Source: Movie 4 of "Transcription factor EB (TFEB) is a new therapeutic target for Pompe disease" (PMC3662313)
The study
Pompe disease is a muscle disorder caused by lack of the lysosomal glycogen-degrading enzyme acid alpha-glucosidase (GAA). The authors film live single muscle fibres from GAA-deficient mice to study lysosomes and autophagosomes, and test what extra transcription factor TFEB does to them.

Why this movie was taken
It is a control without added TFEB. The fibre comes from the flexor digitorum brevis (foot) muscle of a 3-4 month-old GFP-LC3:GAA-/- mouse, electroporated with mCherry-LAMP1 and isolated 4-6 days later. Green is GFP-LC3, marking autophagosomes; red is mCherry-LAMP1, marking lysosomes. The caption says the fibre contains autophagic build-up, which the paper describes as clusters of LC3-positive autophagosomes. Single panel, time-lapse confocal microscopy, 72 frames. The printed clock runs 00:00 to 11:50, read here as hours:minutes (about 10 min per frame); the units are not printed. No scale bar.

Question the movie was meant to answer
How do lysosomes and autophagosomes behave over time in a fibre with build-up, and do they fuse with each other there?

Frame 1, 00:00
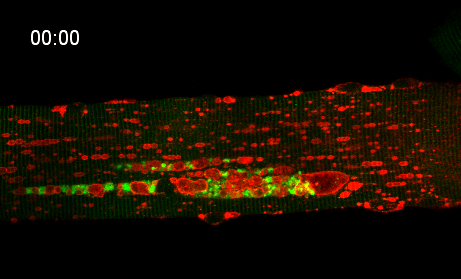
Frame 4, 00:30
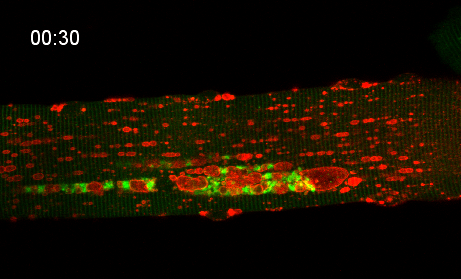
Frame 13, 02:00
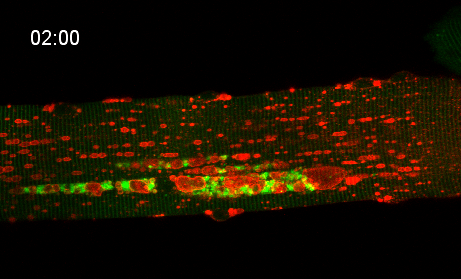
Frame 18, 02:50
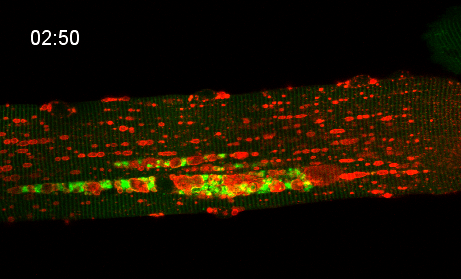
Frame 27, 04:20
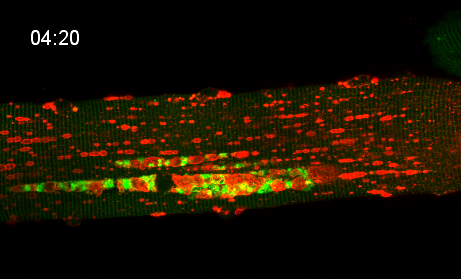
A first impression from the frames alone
The optical section partly returns to its starting level, but LC3 and its overlap with LAMP1 do not return to their starting state. Seen: the giant lysosome has a crisp outline at 00:00, is a diffuse striated patch from about 02:50 to 08:00, and has a sharp outline again by 10:00-11:50. One blunt body and one small body again lie just beyond its tip. The lower surface nucleus is also prominent early, indistinct in the middle, and clear again at 11:30-11:50. Inference: the fibre rolled or drifted out of plane and partly back, so start and end form an approximate internal focus control. The core and collar nevertheless end with more LC3 and more mixing with LAMP1 than at 00:00. This makes a purely optical cause less likely than the earlier notes allowed and favours real LC3 accumulation. The return is incomplete, because one upper nucleus is replaced by a row of lysosomes.

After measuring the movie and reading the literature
Diseased muscle fibre gains autophagosome signal on lysosomes
In one Pompe muscle fibre filmed for about twelve hours, the imaged slice drifts and only partly returns, while the autophagosome marker rises on lysosome pixels in all four stretches of the fibre outside the central build-up; inside the build-up a rise is seen too, but slice drift clearly inflates or distorts it.

The decisive test, volume imaging, cannot be run on this movie, and its substitute went against the finding: the core is not in the same section at start and end.

The fibre carries a central mass of autophagosomes and swollen lysosomes. The first reader saw landmarks blur and sharpen again while LC3 stayed high, and used them as a focus control. Of seven places compared, only the lower surface nucleus returns well (match 0.57 to 0.89). The giant lysosome returns partly, with a changed shape (0.79). The core, collar, both ends and upper fibre do not. Opposite width changes along the fibre suggest tilt or roll. Section change matters: in the upper string LC3 area fell from 269 to 95 pixels within an hour as its lysosomes faded, and 62% of the build-up rise falls in frames 10-31, when the section changed.

A real LC3 gain is nevertheless likely, on other evidence. On lysosome pixels outside the build-up green rises in 4 of 4 regions, while a shifted control stays low and unsaturated pixels also gain. The rise follows time (0.99) and hardly the returning landmark (-0.35). In the left string of the build-up recognisable LC3 blocks, in a fairly matched slice, dip and then rise from 50 to 87. Four of four build-up parts end with more LC3. Overlap is less clean: core M1 moves from below to modestly above a shifted null (0.91 against 0.83), the collar barely exceeds it (0.84 against 0.81), and in the left string overlap peaks and then declines.

LC3 rises on LAMP1-bright pixels in 3 of 3 other movies opened, though in two the bright-red area halves and in Movie 2 the share of puncta on red hardly changes. The paper reports such stress-induced surges. It does not, in the passages and figures opened, report one in Movie 4, which it uses to say that fusion in build-up is rare or non-existent; a later review repeats that.

Seen: partial local return of the section, and lasting LC3 gain in one fibre. Untested: stress as the cause, fusion, lysosomal acidity, and how much of the core's change is real. What is left as new is a single-fibre measurement that the build-up may share in a known surge. Z-stacks with summed volumes, a pH-insensitive LC3 tag and a low-light control would decide it.

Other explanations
1. Section change alone. FOR: core match only 0.66 at the end, 62% of the rise in frames 10-31, upper-string LC3 area 269->95 within an hour, one-way left width change. AGAINST: steady rise on lysosome pixels in 4 of 4 outside regions, left-string blocks, 3 of 3 movies. Sole cause of everything 8%; main cause of the core numbers about 60%.
2. Gain, black-level or display drift. FOR: background green 20->28, largely early. AGAINST: shifted control stays at 2-5.5 while lysosome green rises about sixfold. Main cause 3%.
3. Red bleed-through with rising saturated red. FOR: largest excess on saturated red, whose true increase is hidden. AGAINST: saturated pixels carry only 4 levels in frame 1 and unsaturated bins rise too (2.5->10.9). Main cause 5%.
4. Loss of lysosomal acidity unquenching GFP, or autofluorescence. Fits green on LAMP1 bodies; not testable here. Contributor 25%.
5. Packing or docking without fusion. End overlap exceeds the shifted null only modestly (core 0.91 v 0.83, collar 0.84 v 0.81). Open, about 50-60% for the core.

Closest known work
Nearest: PMC3662313 (opened, source): same mice, same surge; differs in calling build-up fusion in Movie 4 rare or non-existent and, in the passages read, not measuring LC3 there over time. PMC4135233 (opened; review by the same group): repeats that fusion was essentially non-existent in autophagic areas over several hours. PMC10915738 (opened): GFP-LC3 in living Pompe muscle, build-up and clearance by gene therapy, no hours-long LC3 rise on lysosomes in the passages read. PMC3667065 (opened): abstract only, no time-lapse. Five searches gave nothing closer. Left as new: only the measurement that, in one fibre, LC3 and its overlap with LAMP1 rise during Movie 4, with depth uncontrolled in the core.

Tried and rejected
Misplaced string and core boxes (also parts of the label use in it) discarded and replaced by checks. Start and end as matched whole sections: rejected. Green inside the giant lysosome (4 -> 57 at a hand-placed centre): not proof of filling, because until about frame 19 it equals the surroundings, the slice had left the lumen, and the end slice differs; the late excess (45-54 inside, 31-44 outside) is suggestive only. Core summed intensity rejected for bad background. Repeated frames: none seen. Not run: per-lysosome counts, Movie 7, uncertainty on the overlap null.

